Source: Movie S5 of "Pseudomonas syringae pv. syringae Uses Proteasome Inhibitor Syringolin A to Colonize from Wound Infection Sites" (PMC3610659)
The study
The authors infect leaves of the wild tobacco Nicotiana benthamiana with strain PsyB728a, which makes the small-molecule proteasome inhibitor syringolin A (SylA), or with a ΔsylC mutant that cannot make it, and test what SylA does during infection from wound sites.

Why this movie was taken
It belongs to a confocal series comparing the motility of the two strains in culture, in the leaf and in leaf exudate. This one shows the wild-type strain, with no added chemical, 24 h after infiltration into a leaf at 10^5 bacteria/mL. Green: bacteria expressing GFP. Red: chloroplasts of the host cells. Single field of view; a bacterial colony lies in the lower part and its edge towards the top. The movie has 100 frames covering a stated 200 s, so about 2 s per frame if evenly spaced. No clock or scale bar is printed. The caption gives the frame as 512 × 512 µm, but this may be the pixel size; the paper says bacteria are 1–2 µm long.

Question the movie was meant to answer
At this stage of infection, do wild-type bacteria move, and does this depend on where they are relative to the colony?

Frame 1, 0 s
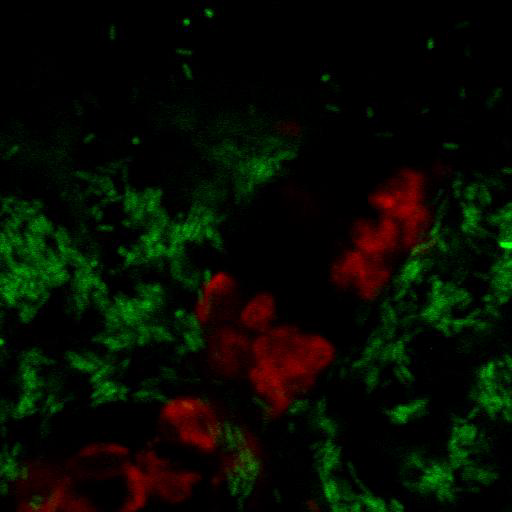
Wild-type *Pseudomonas syringae* is growing in infected leaf tissue, probably in the apoplast, the wall-bounded space between mesophyll cells, where it feeds on what the host releases. Chloroplasts mark the host cells, but they are clumped and misshapen, one of them hollow, rather than the mostly separate, rounded bodies seen six hours after infiltration with this strain. The host cells are therefore probably damaged or collapsing; the authors describe the matching ΔsylC colony as filling a collapsed host cell with degenerating chloroplasts. One day after a dilute inoculum, GFP-expressing bacteria form dense, irregular clumps beside these clusters, so a colony is established, most likely by local division. Beyond its edge, separate rods lie in open space at varied orientations, some looking like dots, probably because they are tilted or end-on. If the rods are 1–2 µm long, the field spans only tens of micrometres, so 512 is probably the pixel count.

*P. syringae* swims with polar flagella and needs liquid to do so; in culture it can also swarm over wet surfaces, helped by surfactants. This strain also makes SylA, which inhibits the host proteasome and, in other work, suppresses salicylic-acid-dependent defence [PMC4262972], so it could favour spread. The movie tests whether cells move and whether packed and peripheral cells differ; SylA's role requires comparison with ΔsylC.

For now the population is spatially split into crowded colony and scattered individuals. The scattered cells could be swimming, drifting or attached; one frame cannot tell.

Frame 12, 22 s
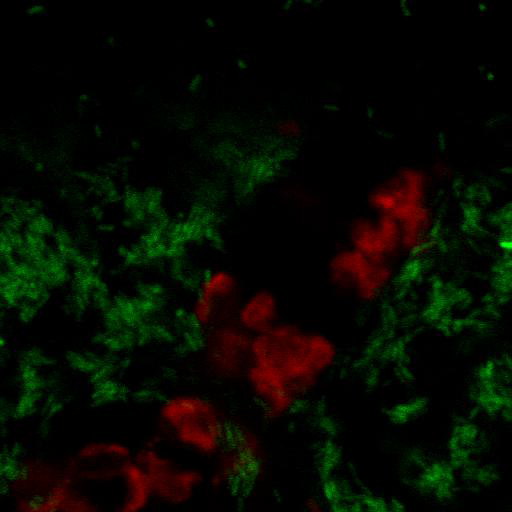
The colony and the bacteria beyond it are now in different physical states. Packed bacteria hold their arrangement for 22 s, as do the neighbouring chloroplasts, so leaf or stage drift cannot explain the changes outside. There, many single rods change position and orientation. One just beyond the colony edge turns repeatedly yet shifts by only about a body length, while others farther out wander two or three body lengths, about half a length every 2 s. A few scattered rods stay fixed, probably held on a host wall, so being outside the colony does not guarantee movement.

The mobile cells must be in liquid, which answers the earlier question in part: they are not all attached. Slow turning and wandering in small steps fit Brownian motion, whereas flagellar swimming, about 32 µm/s in *P. putida* [PMC9765564], would carry a cell many lengths or out of view between frames. Some cells do appear or vanish, but leaving the focal plane would look the same. Crowding, wall contact or a secreted matrix may immobilise the colony.

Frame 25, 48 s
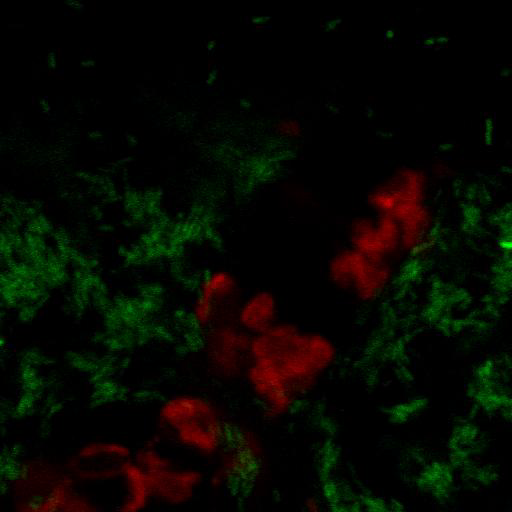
Motility now looks graded with distance from the colony rather than simply on or off. Packed bacteria keep their arrangement for another 26 s. Just outside them, several separate rods turn repeatedly, one swinging from nearly upright to nearly flat, yet their centres shift by less than about a body length. Farther out, many individuals can be followed from one scan to the next: they tumble and wander in steps of about half a body length, some going three body lengths or more, while others fade in and out of focus.

This refines my Brownian reading: an unhindered cell of this size should diffuse several micrometres in 26 s, so the near-edge rods are probably tethered, perhaps by a flagellum or pilus, or confined in matrix. The outer cells are freer, and their short, frequently redirected steps look like diffusion rather than runs of swimming. They shift slightly toward the colony on average, but show no clear common direction along its edge.

One outer rod is about twice the usual length, probably a cell close to division or two unseparated daughters.

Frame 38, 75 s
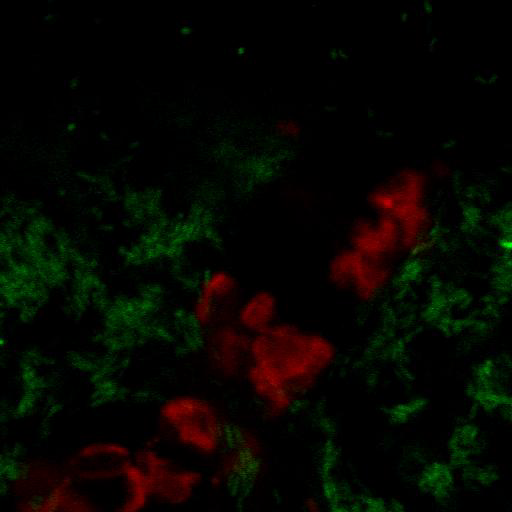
Confinement near the colony edge persists, which strengthens the tethering idea. Two rods just outside the packed cells keep changing orientation for the whole 27 s, yet each stays within roughly a body length of its starting place, while a few neighbours hardly move at all. Free diffusion would probably have carried the turning rods away, so a loose attachment or surrounding matrix fits better. Restraint may not be permanent: the double-length rod pivots at one spot until about 61 s, then fades and is gone by about 67 s. It may have detached and drifted off, or simply tipped out of focus.

Farther out, rods still move in small diffusive steps, but most now also shift the same way, along the edge and toward the colony. Held rods beside them do not share this, so weak flow in the liquid is likely. Two rods wander in from the outer liquid and reach the restrained zone by about 65 s, so the zones exchange cells. A V-shaped outer pair was two distinct rods at 71 s, so it is probably two cells meeting or daughters still joined. The colony and chloroplasts stay put, and no bacteria are seen peeling off the packed mass.

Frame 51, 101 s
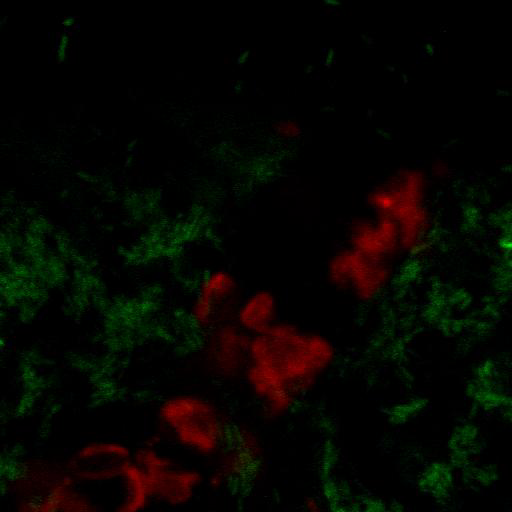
Restraint near the colony edge now looks graded and perhaps reversible. Two rods closest to the packed cells stay at the same two spots for the full 26 s; the outer one swings from nearly flat to steep and the inner one turns abruptly upright at about 80 s, as expected of cells held at one point. A brighter rod slightly farther out wanders back and forth over a couple of body lengths for 22 s, shifts about a body length between 93 and 97 s, and is not seen at 101 s. A dimmer neighbour is lost by about 93 s. Either may have escaped or merely left focus.

The bright rod's roaming is close to what hindered diffusion would allow, so a fixed tether need not explain every edge cell. Outer cells are jostled and also drift together, mostly along the colony edge at about one body length every 8–9 s, as a slow flow of liquid would carry them. An elongated cell at 101 s could be dividing or moving during the scan. The colony and chloroplasts remain still.

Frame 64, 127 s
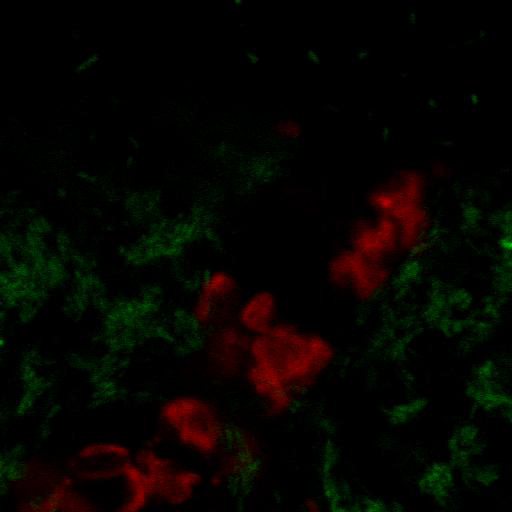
Bacteria well beyond the colony are jostled in liquid rather than swimming away. The elongated cell seen at 101 s can be followed throughout: it turns from upright to flat by about 109 s, is upright again at 119 s and oblique by 123 s, yet its centre shifts only about one of its own lengths. Thermal motion, perhaps slowed by its size or a nearby wall, fits this; sustained flagellar swimming does not. Its steady length in different orientations favours a dividing cell or joined daughters over scan smear. Shorter outer rods behave alike: one, followed from 103 to 127 s, tumbles and moves about four body lengths along the colony edge in small steps. Others fade in and out of focus, so a rare swimmer could still be missed.

The two near-edge rods keep pivoting at their places, while a neighbour holds both position and angle, suggesting flexible tethering beside firm attachment. Another rod, beyond the elongated chloroplast cluster, turns upright by about 109 s and then stays put. The colony remains locked, with no visible escape.

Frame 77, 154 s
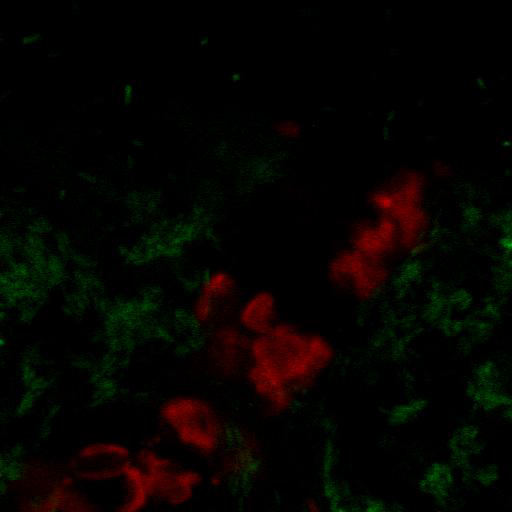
The outer liquid seems to let bacteria wander in three dimensions, so much of the apparent turnover there may be cells leaving the focal plane rather than swimming off. The elongated cell fades by 131 s, and at about 143–145 s one of similar length appears nearby, then turns from shallow to steep by 149 s and upright by 154 s. If it is the same cell, it shifted only about two of its own lengths in 27 s, much as free diffusion would predict. Its shorter look at 149 s is probably tilt, not division. A shorter outer rod turns almost in place between 131 and 135 s, then is lost, while another stays in view to 152 s within about two body lengths. None of these followed cells shows sustained swimming, though fast swimmers could still be missed.

Near the colony, the two pivoting rods stay at their places. A third appears between the inner one and the firmly held rod at about 147 s and is gone by 149 s, probably a free cell crossing the focal plane. The packed mass remains locked, releasing no visible cells.

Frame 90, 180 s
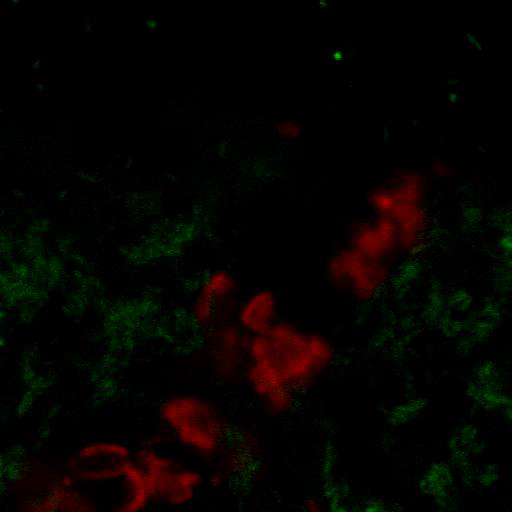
Restraint near the colony edge may be lost, while neighbouring bacteria stay held. Of the two rods that have pivoted there for over a minute, the outer is still at its place at 162 s but missing from 166 s on. It may have detached, or tipped out of focus; its loss is too abrupt for bleaching alone, because the firmly attached rod nearby dims only slightly. The inner one stays and is mostly steep. The firmly attached rod and the upright one beyond the elongated chloroplast cluster have not moved.

Farther out, the liquid appears to carry cells together: nearly all the rods I can follow shift along the colony edge and toward it, about one body length every 8 s, while they tumble. Attached rods do not share this, so flow fits better than leaf movement. The elongated cell swings from upright at 158 s to flat at about 160–162 s, then fades by 166 s and is gone by 172 s, having shifted only about its own length. That supports tumbling out of the focal plane over swimming off. The packed colony is unchanged.

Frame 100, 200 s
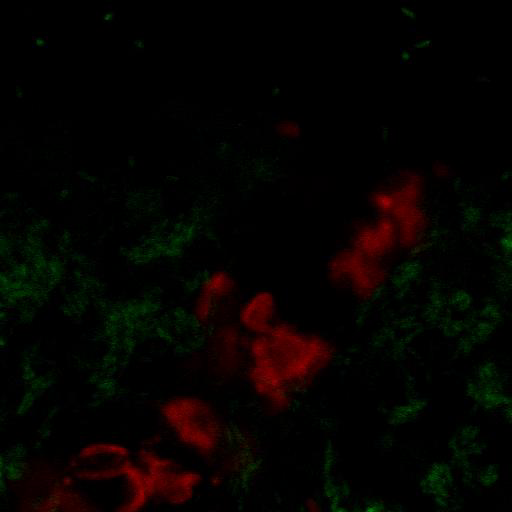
The outer bacteria are still being carried by a slow drift in the surrounding liquid as well as being jostled, and the drift is now at its strongest. Nearly all the outer cells I can follow shift the same way, roughly parallel to the colony edge, while they tumble, at about one body length every 5–6 s. One near the far margin advances about four body lengths between 184 and 200 s; others cover two or three. Attached rods, chloroplasts and colony stay still, so the leaf is not moving; uneven fluid flow fits. Apart from the shared drift, successive steps keep no direction, which argues against slow swimming as the cause.

The inner near-edge rod keeps its place but swings to a shallow angle at about 190 s and back, so it can still turn; at 200 s it looks shorter, probably from tilt. The missing outer rod has not clearly returned. Across 200 s, movement clearly depends on position: packed cells are immobile, edge cells often restrained, outer cells mobile, but flagellar swimming remains unproven here.

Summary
Wild-type *P. syringae* colonises the infected leaf as packed masses, among clumped chloroplasts of probably damaged host cells, bordered by liquid that holds single bacteria. From 0 to 200 s the packed cells and host chloroplasts keep their arrangement, so leaf or stage movement cannot explain the motion outside. Crowding, matrix or wall contact probably holds the colony. I saw no cell leave it, although single escapes could be missed.

At the colony edge restraint is mixed. Some rods stay fixed, while two pivot in place for over a minute, as if loosely tethered or confined; one of these is missing from 166 s. Farther out, most bacteria can be followed between scans. They tumble and step about half a body length every 2 s without keeping a direction, as Brownian motion would produce; the rate is roughly 0.1 µm²/s if rods are about 2 µm long, somewhat below my estimate for free diffusion in water. They also share a slow drift along the edge and toward the colony, clear from about 50 s, variable, and fastest along the edge from 184 to 200 s. Held rods do not drift, so weak flow in the liquid is likely.

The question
The movie answers most of it. Wild-type bacteria do move 24 h after infiltration, and this clearly depends on position in this field: packed cells are immobile, edge cells often restrained, outer cells mobile. The 0, 48, 101, 154 and 200 s frames show this, with the colony pattern preserved while outer cells are rearranged.

Active swimming is not shown. The cells I could follow fit diffusion plus drift, and they look like crisp rods, whereas in the culture movie of this strain many cells smear into curved streaks and neighbouring frames barely match, as swimmers would. Fast or out-of-focus swimmers could still be missed. The ΔsylC colony movie shows packed cells equally locked, so immobility in a colony does not by itself reflect SylA; one field of each cannot show what SylA contributes outside.

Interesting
1. Colony GFP falls by about 70% by 200 s and fixed edge rods dim by about 70% or more, whereas the brightest outer cells lose only about 40%. Trapped cells probably bleach while outer ones are replaced from unilluminated liquid. I am moderately sure; almost no part of the colony brightens, which argues against focus drift as the main cause. Bleaching a small region in each zone and measuring recovery would test exchange.

2. Edge rods pivot without travelling, one disappears, and outer cells wander into their zone. This could be reversible attachment through a flagellum, pilus or matrix, a possible step between colony and dispersal. Pivoting is clear; its cause and any release are uncertain. Fast three-dimensional imaging of flagellar, pilus and matrix mutants would test this.

3. One rod within the colony at the field margin is much brighter than its neighbours at 0 and 48 s. It may express more GFP, carry more plasmid if the reporter is plasmid-borne, or lie better in focus. My confidence is low. Z-stacks with a second, constitutive chromosomal reporter would separate these.

